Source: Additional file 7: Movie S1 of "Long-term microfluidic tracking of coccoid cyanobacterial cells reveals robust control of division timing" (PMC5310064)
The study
The authors grow the small, slow-growing cyanobacterium Synechocystis sp. PCC6803 in microfluidic chambers with controlled LED light, film it for days in continuous light or in light-dark cycles, and extract cell outlines, volumes and lineages to study how growth and division are coordinated.

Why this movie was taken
It is part of the basic description of cells in continuous light. Three panels side by side each follow a different set of sister cells. Images are bright-field, with no fluorescent marker or colour code; no mutant or drug treatment is mentioned. Chambers are 25 µm high, were pre-treated with polylysine to promote attachment, and do not force cells to grow along one direction. The study's images were taken with 20× magnification every 10 min; the movie has 32 frames, but no clock or scale bar is printed and its exact frame interval is not stated. Cells are about 1–2 µm.

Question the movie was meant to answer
How do the two sister cells of a pair behave around division, in shape and in position relative to each other, and over what time?

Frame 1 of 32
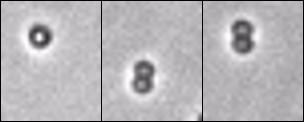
Synechocystis is a spherical, photosynthetic bacterium that fuels growth with light captured in its thylakoid membranes, so under continuous light it can grow and divide without waiting for dawn. From other work, an FtsZ ring at midcell guides the ingrowth of membrane and peptidoglycan wall, pinching the sphere into two lobes that become sister cells; successive division planes tend to be perpendicular. Here nothing forces the cells to grow along one axis, and their only anchorage is to the polylysine-treated surface, so sisters may be able to turn, tilt or part. The movie asks when they do so relative to division.

In the middle and right panels, the cells are at a late stage of division or have just finished it: each is a dumbbell of two nearly equal lobes with a clear waist, consistent with symmetric midcell division. Bright-field cannot show whether the septum has closed, so the lobes may still share cytoplasm or may be separate sisters held together by wall or envelope material.

In the left panel only one round outline is visible, with a dark rim and bright centre. It could be a single undivided cell, but in a 25 µm-high chamber it could also be a pair standing on end, one sister hiding the other. Later frames should distinguish these.

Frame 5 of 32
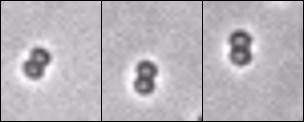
The left cell was most likely a pair of sisters standing on end, and it has now tipped over. The single round outline persists through frame 3, then two nearly equal lobes appear in frame 4. Each lobe is almost as wide as the original outline, so one sphere would have had to nearly double in volume and constrict within one frame step. That is implausible for a bacterium known to need hours to double, though an incoming cell cannot be strictly excluded.

The sisters shift by about a cell width as they tip, then turn by nearly 20° in the plane while staying in contact. Septum, shared wall or envelope material probably still joins them. The tipping probably reflects weak surface anchorage, with flow, thermal jostling or growth supplying the push; bright-field cannot separate these.

The middle and right sisters have neither parted nor pivoted. Their lobe centres draw apart by only about 4–5% over these four steps, in the direction expected if the cells keep growing and constricting, but close to the limit of what can be resolved.

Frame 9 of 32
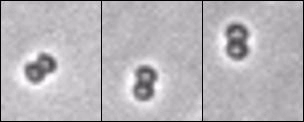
The left pair keeps turning on the surface without coming apart. Over these four steps its long axis swings by roughly 25°, a little in each frame and always the same way, unlike the abrupt tipping before. Thermal jostling alone would be expected to reverse direction at times, so a bias is more likely over this stretch, perhaps from flow, uneven adhesion or growth against a sticking point. That is a guess. Because each sister is a nearly featureless sphere, bright-field cannot tell whether the joined pair rotates as one body or one sister rolls around the other, so the turn does not prove that the septum is complete.

The middle and right pairs hold their axis and act as a comparison: sisters can stay aligned for the same number of frames. They are not static, though. Their lobe centres have drawn apart by about 8–9% since the first frame, and the outlines, most clearly the right one, have enlarged. These dumbbells are therefore still growing, and probably still constricting or rounding up at midcell. No pair has separated.

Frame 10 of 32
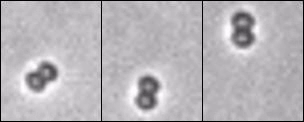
The sisters in all three pairs stay joined and keep their orientation, so division shows no clear progress over this step. Each pair is displaced by roughly half a cell width, but both sisters move together, with nearly unchanged spacing and axis. The left and middle pairs shift in almost the same direction, and the right pair moves roughly the opposite way. A jump in stage position or image alignment is the simplest reading. Gliding or flow would more likely turn or tip such weakly held pairs, although brief slippage cannot be excluded.

The left pair's slow turn is not detectable here, so whatever biased it is not acting evenly; sticking to the surface may have paused it.

The waist of the right pair looks slightly deeper, which could mean wall remodelling at the division site is separating the sisters' outlines. A small focus change would look the same, so deeper constriction needs to persist before it counts.

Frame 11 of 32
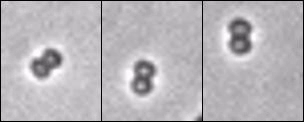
The sisters stay joined in all three pairs, and division makes no visible progress over this one step. The middle and right pairs keep their axis, spacing and waist, while the left pair turns by at most a few degrees, too little to show that its slow rotation has resumed.

Each pair again moves as a unit, the left and middle pairs by a little over half a cell width in one direction and the right pair by less in roughly the opposite direction. A dark object, probably another cell, comes back into view at the corner of the middle panel. It has shown there in earlier frames whenever the pair sat at this position, always at the same distance from it. The pair and its neighbour are therefore fixed to the same surface and the whole field shifts, rather than cells crawling or drifting in.

The right pair's waist does not deepen further, so the earlier hint of constriction gains no support. Wall cleavage between sisters is probably too slow to resolve over one step, or their septum is already complete and only the wall or envelope link persists.

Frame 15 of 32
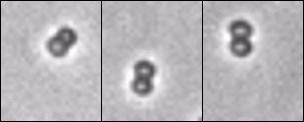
The sisters in all three pairs are still joined, but the left pair changes how it sits. Between frames 13 and 14 its axis swings back by about 8°, against the direction of its earlier turn, and at the same time the pair slides sideways by about half a cell width and stays there. The reversal weakens the idea of a constant turning force. A joined pair that slips and re-sticks on the polylysine fits better, with flow or pilus activity as possible pushes. By frame 15 its lobe centres lie closer together than before and its waist is shallower, one lobe with a paler centre and a darker partner. Growing cells do not draw together, so the pair has probably tilted, with one sister rising off the surface; a focus change could add to this.

The middle pair moves away and then returns, and the object at its panel edge disappears and reappears with it, which strengthens the field-shift reading. The middle and right pairs keep their axis while their lobe centres continue to draw apart, by about 12–14% since the first frame, the right pair faster. Growth and rounding of the sisters thus go on without parting.

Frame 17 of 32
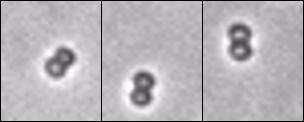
The sisters remain joined in all three pairs, with no resolvable progress in separation over these two steps. In the left pair, the tilt suggested last time has partly relaxed rather than carried on: the lobe centres regain about half of the spacing they had lost, the notch between them is a little clearer, and the axis holds. The pose at frame 15 was therefore partly a brief tilt or a focus effect. One sister still looks darker with a duller centre, while the sisters in the other pairs stay more alike, so a slight, stable tilt remains plausible. The lasting link probably keeps the pair together while adhesion holds its pose.

The right pair moves one way and then back as a unit. The middle pair stays nearly put before moving off, and the object at its panel edge leaves the view with that shift, so field displacement still explains this better than crawling. The left pair has no such reference, so some drift is possible; it keeps the sideways position it reached two steps before. Two steps are too few to resolve further growth.

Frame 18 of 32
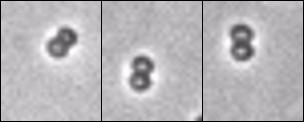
The sisters in all three pairs stay joined, and neither constriction nor separation advances visibly over this step. In the left pair, the spacing between lobe centres is nearly unchanged and the axis turns by only about a degree, within measurement error. One sister remains darker, so a stable tilt is still plausible, but both centres now look duller, which a small focus change could cause.

The left and middle pairs move in the same direction by roughly a cell width or a little less, each as a unit, and the object beside the middle pair comes back into view with this shift. Field displacement therefore probably explains the left pair's jump in this step too. It does not account for the sideways offset that the left pair has kept since frame 14, which still looks like a slip over the surface. The right pair barely moves, and its waist and axis hold. The link between sisters evidently outlasts these shifts, but bright-field cannot show whether it is an unfinished septum or wall and envelope material left after closure.

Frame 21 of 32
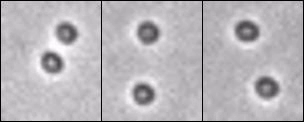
The sisters have parted in all three pairs, so in each the division septum must be closed and the last wall or envelope link broken. The left sisters separate first, with a clear gap by frame 20 that widens at frame 21. The right pair's waist deepens and its lobe centres draw apart over frames 19 and 20, until the sisters barely touch, so here constriction or wall cleavage does advance. The middle pair stays joined at frame 20, with no comparable warning.

The middle and right sisters end about two and a half cell widths apart, centre to centre, within one step. In both pairs one sister stays in place relative to the neighbouring cell at the panel edge and the other makes the whole leap, about two cell widths. Growth is far too slow for that, and a field shift or a push on both cells alike would not single out one sister. Release of wall tension might start the parting, but loss of grip by one cell, carried by flow, or the jerky pilus-driven twitching known in *Synechocystis* (PMC7076178) more plausibly completes it. The right and left axes also turn, by roughly 15–20°, so sisters need not leave along the division axis.

The near-coincidence may reflect clips aligned to separation rather than synchronized cells.

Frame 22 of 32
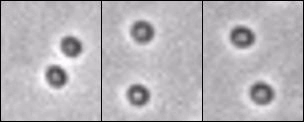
The fast phase of parting is over, but only the left and right sisters have come to rest relative to each other. Their spacing changes by no more than a few hundredths of a cell width. The middle sisters still move apart, by a little under a tenth of a cell width. That is small, but the right pair's spacing repeats to about a hundredth of a cell width, so the increase is real.

Each pair also shifts by up to about two-thirds of a cell width, with both sisters travelling almost identically. With no link left to make them move as one, this supports field displacement over crawling, more strongly than the joined pairs could.

The drop from a leap to rest or slow creep argues against steady flow or continuous twitching as the cause. A short pulse of flow, intermittent pilus activity or sudden loss of adhesion fits better, with the cells probably re-sticking to the polylysine afterwards, the middle pair less firmly. No growth is resolvable over one step.

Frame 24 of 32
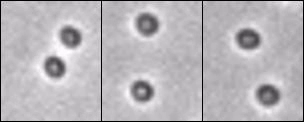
The middle sisters keep creeping apart, while the left and right sisters hold station. Middle spacing grows by roughly one-sixth of a cell width, mostly by frame 23. Parting there is a leap with a slow tail rather than a leap and a stop. With the link gone, only adhesion resists movement, so a loosely held cell could slip under weak flow or pull itself by intermittent pilus activity; bright-field cannot tell which. The common displacements of each pair still fit field shifts.

The left and right pairs keep their spacing and axis, so their cells are probably re-anchored to the polylysine. Several cells are slightly oval, notably both left sisters and the upper right cell, about a fifth longer than wide, with the long axis roughly across the original pair axis. Part of this is inherited: a cell made by halving a dumbbell is naturally short along the division axis. In a companion movie of the study, newly parted sisters have the same oval form and later divide across their long axis, roughly perpendicular to the previous plane. The shape may therefore foreshadow the next division here, although nothing lengthens measurably over these two steps.

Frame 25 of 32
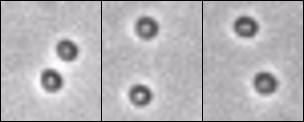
The left and right sisters hold their positions relative to each other, so for them parting has, for now, run its course. The middle pair's creep slows but does not stop: its spacing rises by about 4% of a cell width, small yet several times the scatter seen in the steady right pair, and its axis turns by about a degree. A loosely held cell that is still slipping on the polylysine, or pulling weakly with its pili, fits this better than steady chamber-wide flow, which should also disturb the other pairs. The left and right pairs shift by roughly half a cell width or more, but their sisters travel together without any link, as expected if the field moved.

The left sisters and the upper right cell keep their slightly oval outlines, roughly across the axis they shared with their sister. This persistence makes a passing focus effect less likely and would suit growth toward a perpendicular division plane, but no cell lengthens measurably in this step and none shows a new waist. The shape left by halving the dumbbell, or tilt, therefore remains possible.

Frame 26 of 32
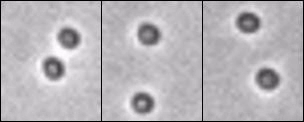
The left and right sisters hold station through this step, with spacing and axis unchanged, while the middle sisters creep on. Middle spacing again rises by about 4% of a cell width, as in the step before. Each increment is tiny, but a repeated increase in the same direction, beside a right pair that shows none, points to continuing slow slip or weak pilus-driven movement of a loosely held cell. The other cells probably rest on the polylysine. The left pair shifts by more than half a cell width and the others by less, but unlinked sisters travel almost equally, as expected for field displacement.

Most cell centres look duller, more likely a focus change than a change in thylakoids or pigment, since it affects all three pairs at once. The left sisters and the upper right cell stay oval despite this, so their shape is probably not just a focus effect. Growth toward a perpendicular division remains possible, but none lengthens measurably in this step or forms a waist.

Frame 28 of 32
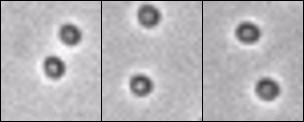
The left sisters start creeping apart, the middle sisters continue at a slower pace, and the right sisters hold station, so the left pair's earlier quiet was a pause rather than firm re-anchoring. Left spacing grows by roughly one-tenth of a cell width, mostly by frame 27, with little turn of the axis. With no link left, a loosely held cell could slip on the polylysine or make a weak pilus-driven movement. Growth is unlikely to push them apart, because a clear gap already separates the two cells.

Middle spacing gains about 4% of a cell width over the two steps, while the right spacing stays within measurement error. The middle pair moves by most of a cell width together over the last step, and its neighbour just enters at the panel corner, as field displacement predicts. Measured against that neighbour, the sister that stayed put at parting is still in place, so the one that leapt is also the one now creeping.

The left sisters and the upper right cell remain oval without a waist, so the approach of a next division stays a guess.

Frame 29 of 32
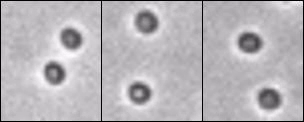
The left and middle sisters both keep edging apart, while the right sisters stay put relative to each other. Left spacing rises by a little under one-tenth of a cell width, in the same direction as the previous two steps, so a slow slip on the polylysine or weak pilus-driven movement is now more plausible than measurement scatter. Middle spacing rises by about 6% of a cell width, a faster step in a creep that has not reversed since the pair parted. Any steady chamber-wide flow would have to overcome adhesion unevenly, because the right spacing and axis do not change.

The right pair travels by nearly half a cell width together, and a bright halo, probably from a neighbouring cell, enters at the panel edge behind it, which again suits field displacement.

The left sisters and the upper right cell remain oval, but no cell measurably enlarges in this step or forms a waist, so a next division is still not visible.

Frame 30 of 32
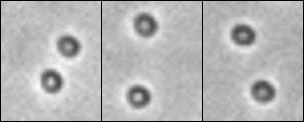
The left and middle sisters still edge apart, but more slowly, while the right sisters keep both spacing and axis. In each of the two moving pairs spacing rises by about 3% of a cell width, with no more than a slight turn of the axis. This is small but above the scatter set by the right pair, and it continues the earlier trend. The slip or weak pilus-driven movement therefore varies in speed, with adhesion to the polylysine probably limiting it.

The right pair moves back together by nearly half a cell width, and the neighbour's halo leaves the view with it, as field displacement predicts.

All the cell centres brighten together, most likely through focus rather than thylakoid or pigment change. Left outlines look slightly broader, but focus alone could do that, so this step by itself is not evidence of growth. The ovals persist without a waist, and no next division is visible.

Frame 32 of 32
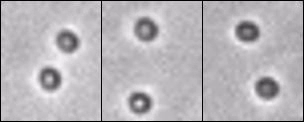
The left and middle sisters keep edging apart, while the right sisters keep their spacing and axis. Left spacing grows by roughly one-tenth of a cell width, mostly in the last step, and middle spacing by slightly less. Variable slip on the polylysine or weak pilus activity probably explains this, and the static right pair argues against a uniform push. All pairs otherwise shift as units, as in field displacement.

The right cells' centres dull, probably through focus or tilt. Growth only becomes clear over many frames: since parting, the left outlines have enlarged by about 10% and the middle ones by about 5%, while the right ones show no gain. The upper middle cell has lengthened by almost a tenth without widening. Ovals persist without a waist, so no next division is visible.

Across the movie, sisters stay joined for about 19 frames, growing and sometimes tipping or turning, then part within one to three frames, after which the pairs creep at most about half a cell width. If frames are 10 min apart, that is about three hours joined. Bright-field does not show when in that time the septum closed.

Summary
Synechocystis* uses light energy to grow and divides by midcell constriction guided by FtsZ, which in other work localizes to its division plane (PMC12462475). Cell wall or envelope material can hold sisters together after the septum closes. Here all three pairs stay joined through about frame 19, held only loosely by the polylysine surface. The left pair, at first seen end-on as one round outline, tips over at frame 4, turns by about 25° more between frames 5 and 9, then slips sideways and swings back by about 8° at frame 14. The middle and right pairs keep their axis, and their lobe centres draw apart by about 15% before parting. All joined pairs enlarge, by roughly 7–17% in outline area, close to the mean rate per frame in the first cell cycle of a companion movie. The left sisters part by frame 20, the middle and right sisters by frame 21. Afterwards the right sisters hold their spacing, while the left and middle sisters creep apart by about a third and a half of a cell width by frame 32. At an assumed 10 min per frame, they spend at least three hours joined, one to three frames (10–30 min) parting, and nearly two hours apart. Left and middle cells go on enlarging after parting, by about 5–10%; the right cells show no gain, and no cell begins a new constriction.

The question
The movie answers this partly. It clearly shows sisters staying together as a slowly growing dumbbell (frames 1–19), then becoming separate, slightly oval cells within one to three frames (19–21). A joined pair can reorient in three dimensions (left, frames 3–5 and 13–14) or hold its axis (middle, right). After parting, centres lie about 1.5 cell widths apart in the left pair and about two and a half in the others, and the axis may have turned. The onset of constriction precedes the clips, and bright-field cannot show septum closure. Three pairs, perhaps aligned in time, cannot give typical durations.

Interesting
1. In the middle and right pairs one sister leaps about two cell widths at frame 21 while the other stays in place beside its neighbour. In the companion movie of two cell cycles the sisters instead part gradually. The jump and its one-sidedness are well supported, its cause is not: sudden detachment of one cell, a flow pulse or pilus-driven twitching after the last link breaks could explain it. Filming every few seconds with tracer beads, in wild type and pilus mutants, would separate these.

2. Creep after parting differs between pairs: middle spacing grows in every step, left spacing in bouts, right spacing not at all. In the middle pair the sister that leapt is also the one that creeps. This could mean uneven adhesion or intermittent motility. I am confident of the difference, but not of the cause. Varying polylysine coating and flow, and comparing pilus mutants, would test it.

3. The left sisters and upper right cell are oval, roughly across their original pair axis, and the upper middle cell lengthens without widening. Halving a dumbbell would itself leave such ovals, but in the companion movie similar ovals elongate and later divide across their long axis, nearly perpendicular to the previous plane. I have moderate confidence that the oval foreshadows the next plane, because no division follows here. A membrane dye with three-dimensional imaging, tagged FtsZ and longer tracking would test it.

